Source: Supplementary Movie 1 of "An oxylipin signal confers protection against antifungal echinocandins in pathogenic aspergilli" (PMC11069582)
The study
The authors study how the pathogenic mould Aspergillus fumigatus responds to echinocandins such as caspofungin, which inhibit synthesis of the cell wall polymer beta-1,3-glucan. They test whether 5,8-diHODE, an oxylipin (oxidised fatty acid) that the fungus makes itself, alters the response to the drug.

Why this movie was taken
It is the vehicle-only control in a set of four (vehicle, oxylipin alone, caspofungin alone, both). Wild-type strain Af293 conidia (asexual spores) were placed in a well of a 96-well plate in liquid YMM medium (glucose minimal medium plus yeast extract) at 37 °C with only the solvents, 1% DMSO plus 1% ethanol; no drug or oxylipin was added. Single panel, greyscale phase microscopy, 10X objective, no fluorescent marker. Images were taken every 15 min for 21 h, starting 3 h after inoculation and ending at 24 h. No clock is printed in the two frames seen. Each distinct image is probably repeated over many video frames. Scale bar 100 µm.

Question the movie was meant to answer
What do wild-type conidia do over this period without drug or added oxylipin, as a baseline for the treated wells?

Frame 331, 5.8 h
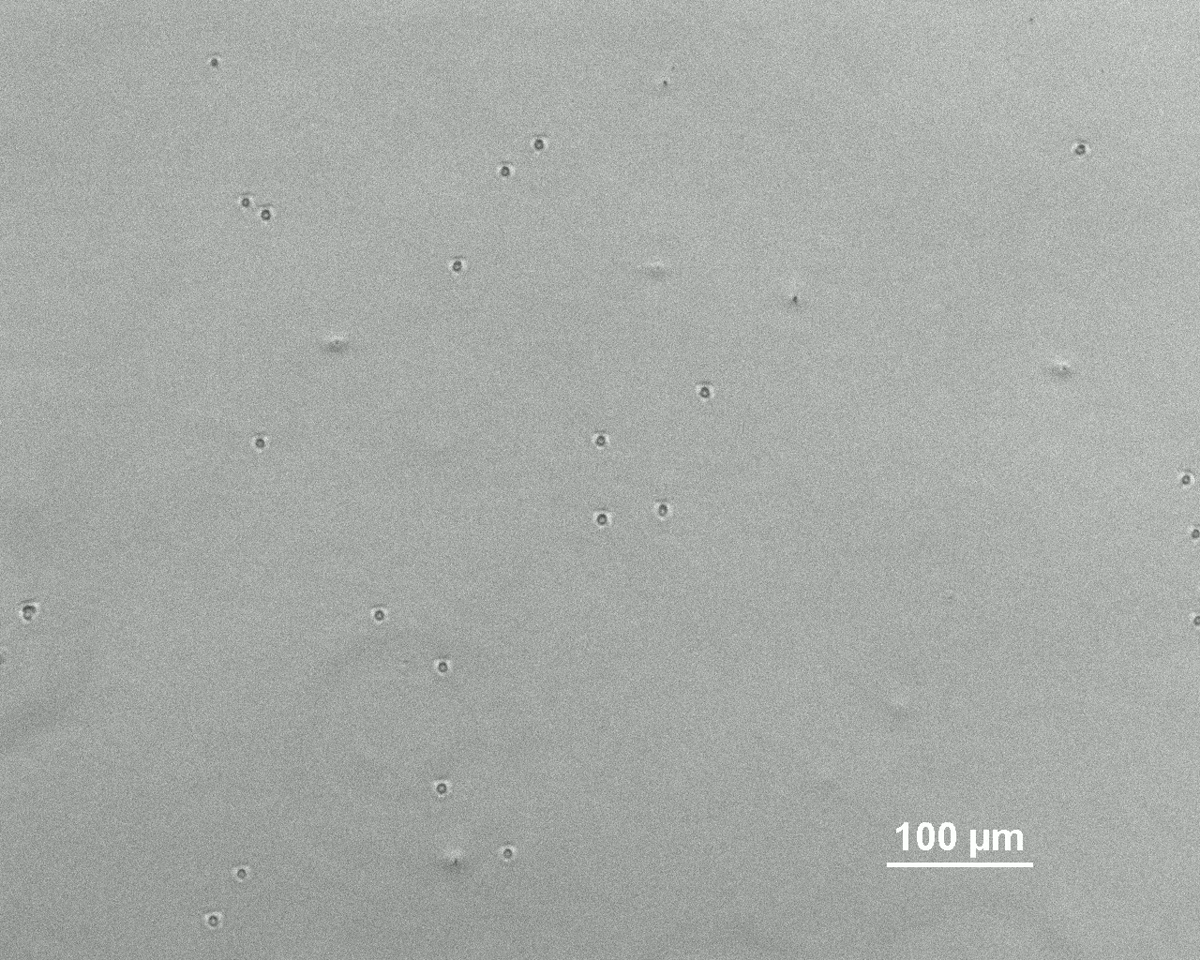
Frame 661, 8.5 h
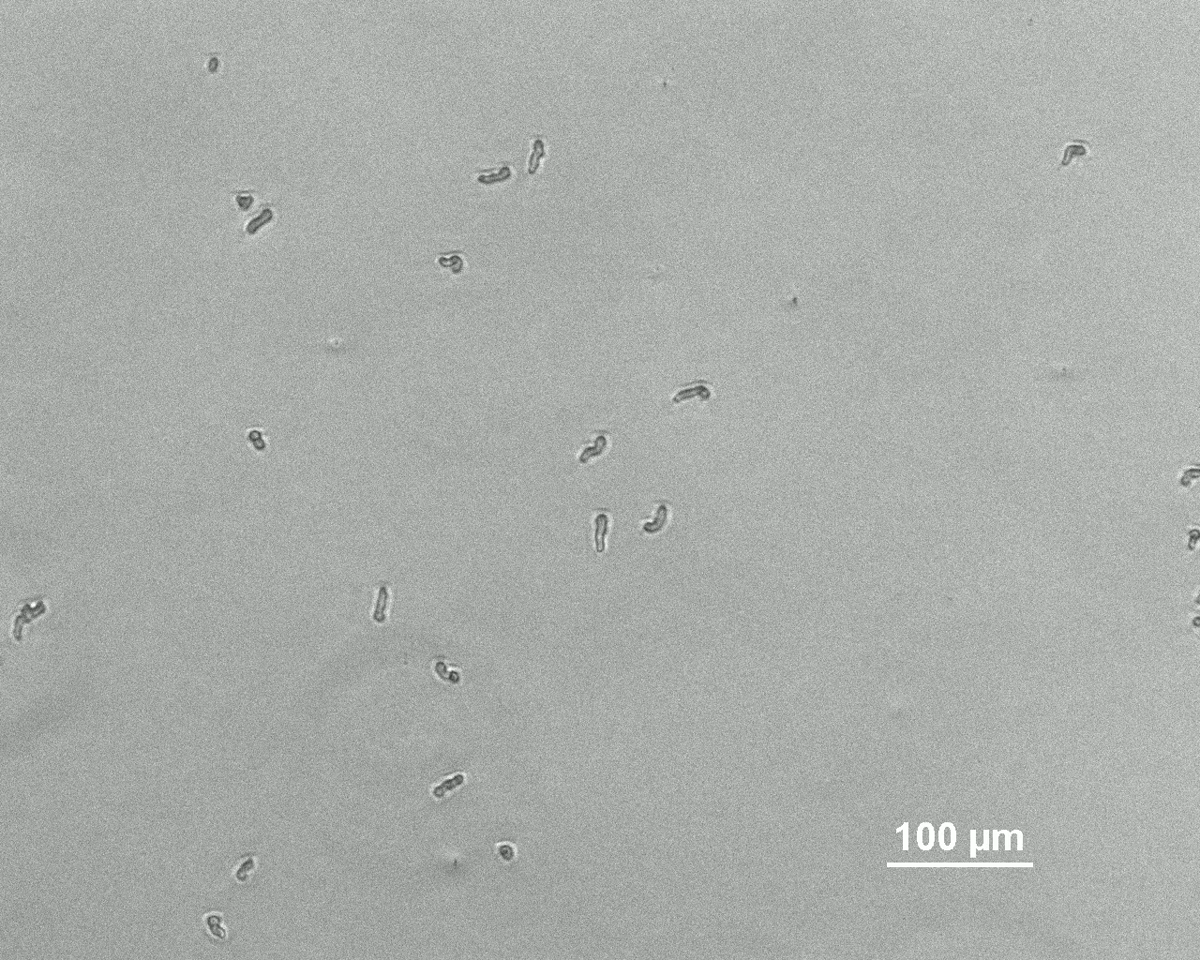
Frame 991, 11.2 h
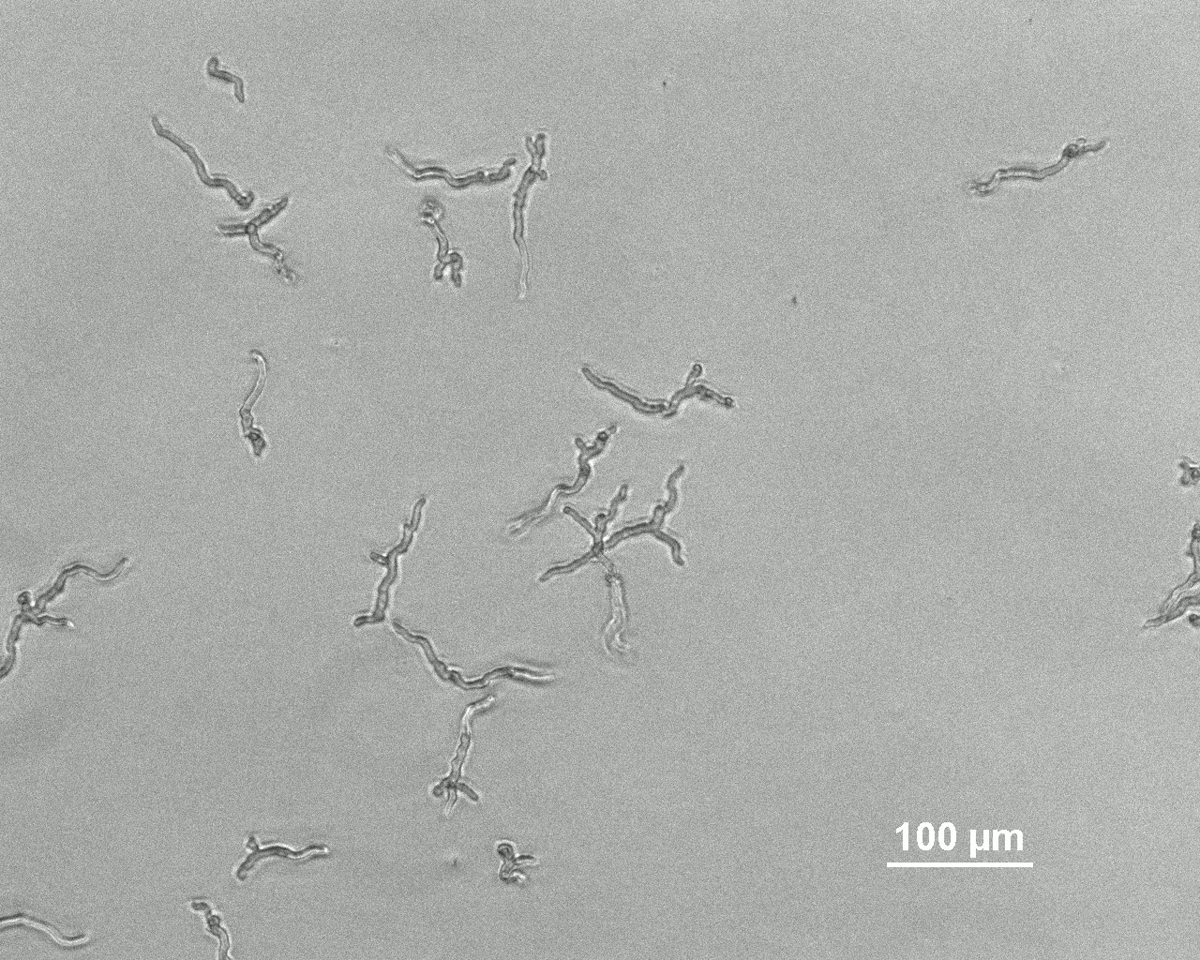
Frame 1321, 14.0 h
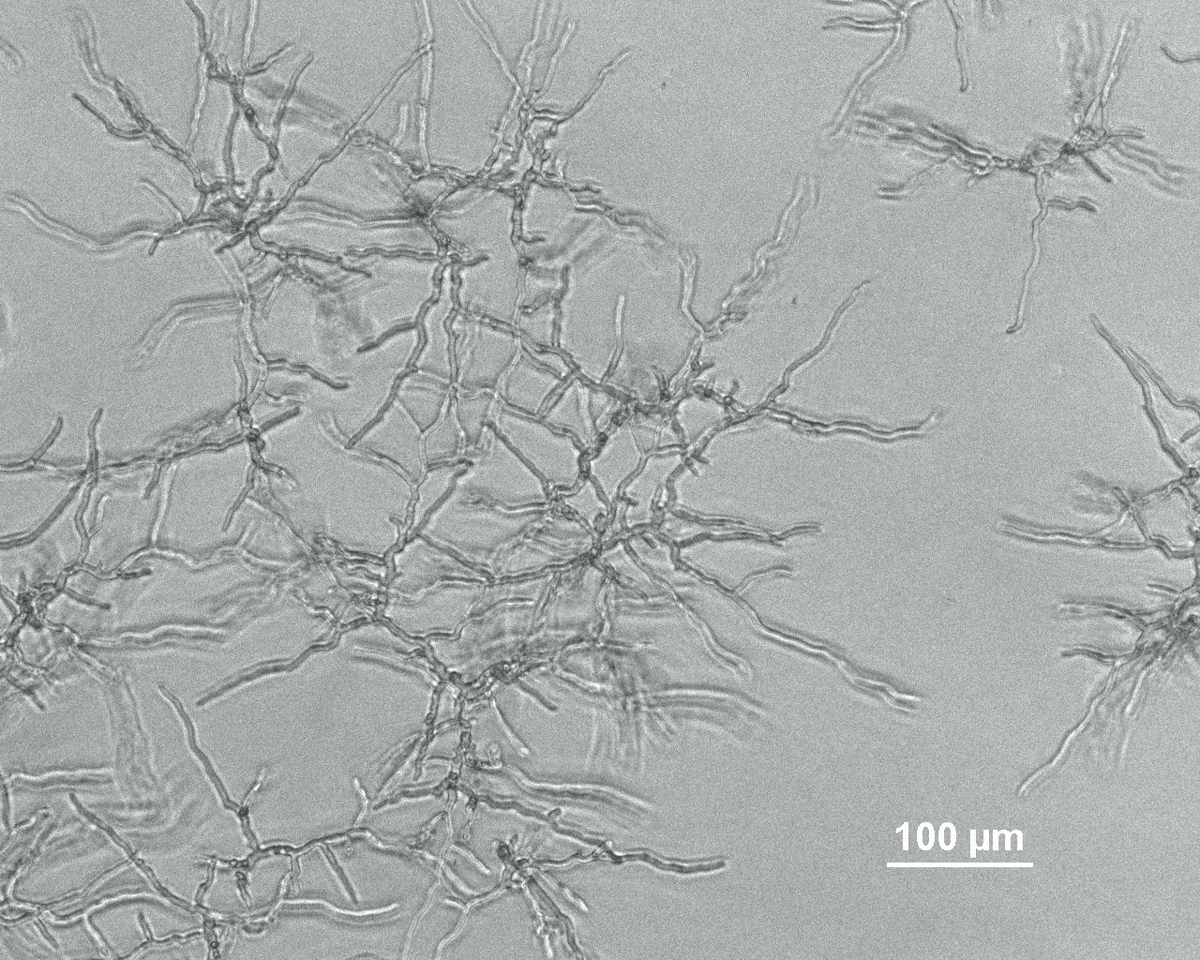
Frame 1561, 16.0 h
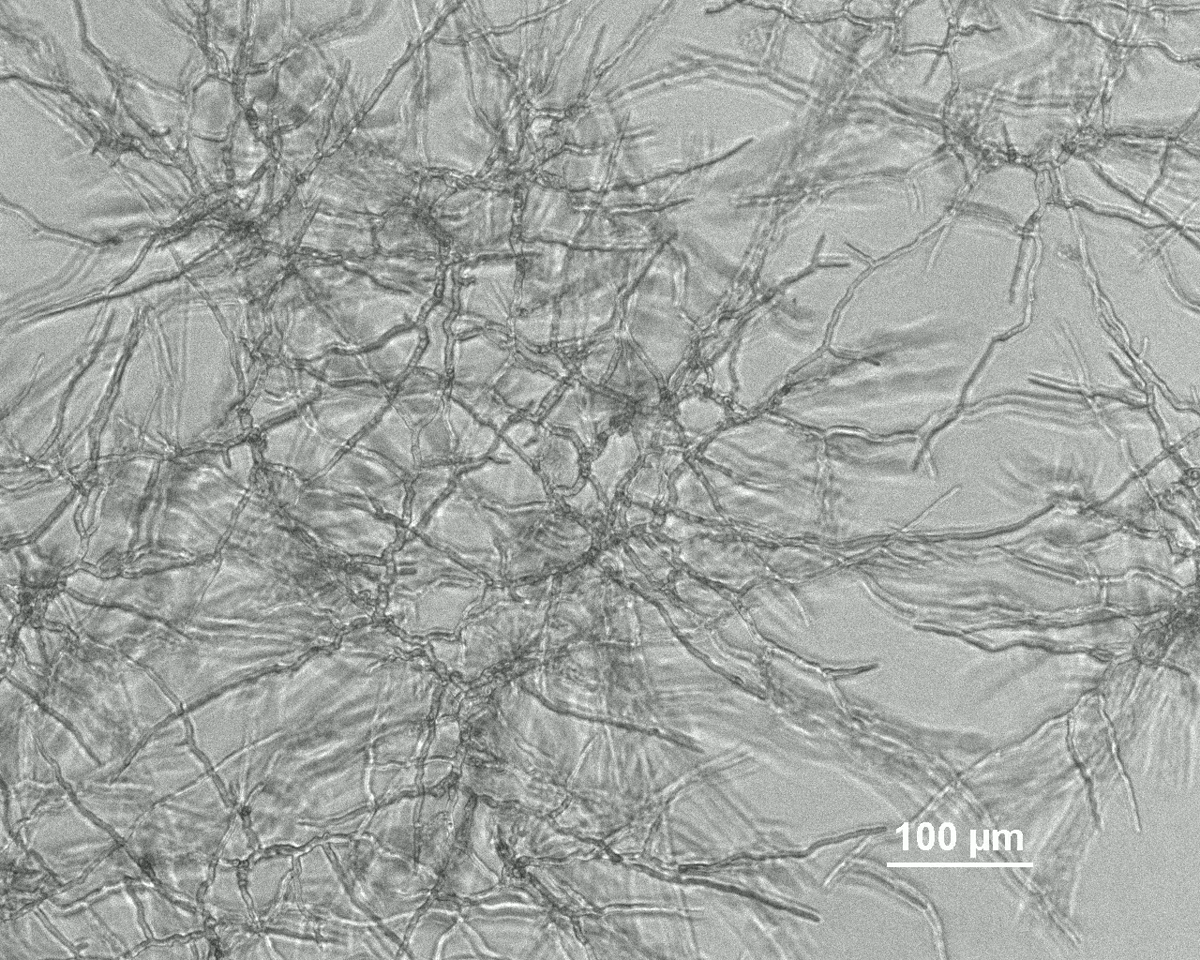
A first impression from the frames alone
Late germlings become multi-tipped almost at once, so branching may follow culture time rather than germling age. Seen: early spores push out one tube from about 6.5-7 h and mostly stay single-tipped for about 3 h. The lower-centre spore is still compact at 10.2 h, has more than one outgrowth by about 11.2 h and several tips by 12.0-12.6 h. The upper-left spore also goes from compact to branched between about 10.8 and 12.6 h. Most early germlings gain side branches or second tubes in the same window. If a germling branched only at a set age or length, the late ones should lag. Inference: a shared signal that builds up in the well could permit branching in all of them together. The fungus's own 5,8-diHODE is one candidate, because added 5,8-diHODE induces lateral branching. Alternatively, nuclei and reserves may have kept accumulating inside the delayed spores.

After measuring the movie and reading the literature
Late-sprouting mould spores partly catch up in branching
In four films of a mould, spores that sprouted late usually waited less time before growing a second tip than spores that sprouted early, yet they still got there later, so neither a shared clock nor time since sprouting alone fits, and the cause is not known.

A germling of Aspergillus fumigatus swells, sends out one tube, and hours later makes a second tip. The first reader saw two late spores become many-tipped almost at once and proposed that branching follows culture time.

One of the two does. The lower-centre spore swells to a large body, has a tube by about 9.25-9.5 h and a side tip near 11 h, the shortest lag of 18. The upper-left spore is elongated by about 8 h and stays single-tipped until 12.0 h, with a longer lag than the median and the last second tip in the field.

I scored 74 germlings in four wells. A pure clock predicts a slope of 0 of second-tip time on tube time, pure germling age a slope of 1. The slopes were 0.32, 0.65, 0.45 and 0.51, pooled 0.48 [0.35, 0.64], and 0.53 with automatic tube times. Of the latest-sprouting third, 16 of 23 had a lag below their movie's median and 18 of 23 still branched later than it.

Measurements against a real shortening: in the main movie the slope is 0.61 without one spore and 0.68 among the early 14; only Movie 5 singly rejects pure age clearly; one censored germling raises Movie 6 to 0.72. Scoring error of 0.4 h cannot make the pooled slope (P=0.001), but 0.6 h could (P=0.11). Against the rejection of a clock: automatic tube times in Movies 1 and 5 give intervals that just include zero.

The cause is untested. I expected growth during swelling to explain it: late cells were larger before the tube in two of four movies, and nuclei are known to increase during swelling (PMC7825634). But allowing for spore size left the slope at 0.52, and a size threshold predicted second tips no better than tube time. Projected area is a poor proxy for volume or nuclei, so cell growth stays the leading inference at about 40%, no more.

A signal in the medium may contribute. Added 5,8-diHODE left the dependence in place, with shifts of -0.30 and -0.45 h whose intervals include zero, one field per condition. The source paper gives branch density at 20 h only and almost no oxylipin in untreated supernatant.

What remains is a modest per-spore relation that I did not find in print in the open literature searched. The headline as written is too strong.

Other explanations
1. Flattening by scoring (15-30 min steps, ill-defined tube onset, unblinded, slow late germlings lost): about 25%. For: 0.6 h error would suffice (P=0.11); Movies 1, 2 and 6 singly are near compatible with age plus 0.25-0.4 h error (P 0.05-0.12, 0.07-0.20, 0.03-0.06); adding one censored germling raises Movie 5 to 0.54 and Movie 6 to 0.72. Against: Movie 5 (P 0.002-0.007), slope 0.25 among its 12 that sprouted by 11 h, pooled result at 0.25-0.4 h error.
2. Shared signal in the well as the only timer: disfavoured, because early sprouters branch earlier (hand scores, permutation P=0.04, <0.001, <0.001, 0.006). Against that rejection: with automatic tube times the intervals in Movies 1 and 5 just include zero (-0.01 to 0.74; -0.01 to 0.57). As a partial contribution it is not excluded, about 15%. Medium exchange or conditioned medium would be needed and cannot be run here.
3. Endogenous 5,8-diHODE as that signal: about 3-5%. Added 5,8-diHODE left the dependence on tube time in place; shift at matched tube time -0.30 h [-0.84, 0.13] and -0.45 h [-0.91, 0.04], one field each: in the predicted direction, intervals include zero. Untreated supernatant holds almost none (Fig. 1e), in shaken older cultures. An oxygenase mutant movie does not exist here.
4. Another cell-internal timer starting before the tube (for example at exit from dormancy): about 15%, not testable without nuclear or dormancy markers.
5. Pure germling age: fits the upper-left spore, not spore 17 or the pooled slope, save under large scoring error (rival 1).

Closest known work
Nearest: PMC7825634 (opened at passages): A. fumigatus germination is asynchronous, nuclei increase during swelling, 25% of germinated conidia have two tubes at 11 h in MM. Left as new: the per-spore relation between tube time and second-tip time. PMC7557911 (opened at passages): secreted 5,8-diHODE induces lateral branching; branch density, hyphae tracked from 15 h, no relation to germination time in the passages read. PMC10449517 (opened at passages): branch events at 12 and 16 h in WT and delta-sltA; no per-spore relation in the passages read. PMC5766585 (opened at passages): Fusarium per-spore growth with lag, branching not analysed. Listings only, not opened: PMC9363317, PMC5429633, PMC3475224, PMC11133280.

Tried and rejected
Size mediation: failed. Size-threshold timer: no better than tube time. Automatic tube time by mask reach: same direction (0.29, 0.54, 0.29, 0.65) but misfires where neighbours merge (spore 3l called at 5.0 h); cleaned and pooled, 0.53. First area-at-second-tip measure contaminated by merged germlings (>1000 um2), redone without merged objects. Left out: left-edge clump (M1), pair 7/8 and tangled no. 3 (M2), M5/M6 germlings crossed by a neighbour; M5 no. 29 and M6 no. 42 used only as censored cases. One observer, not blind. Not testable here: nuclear number, medium exchange, oxygenase mutant.

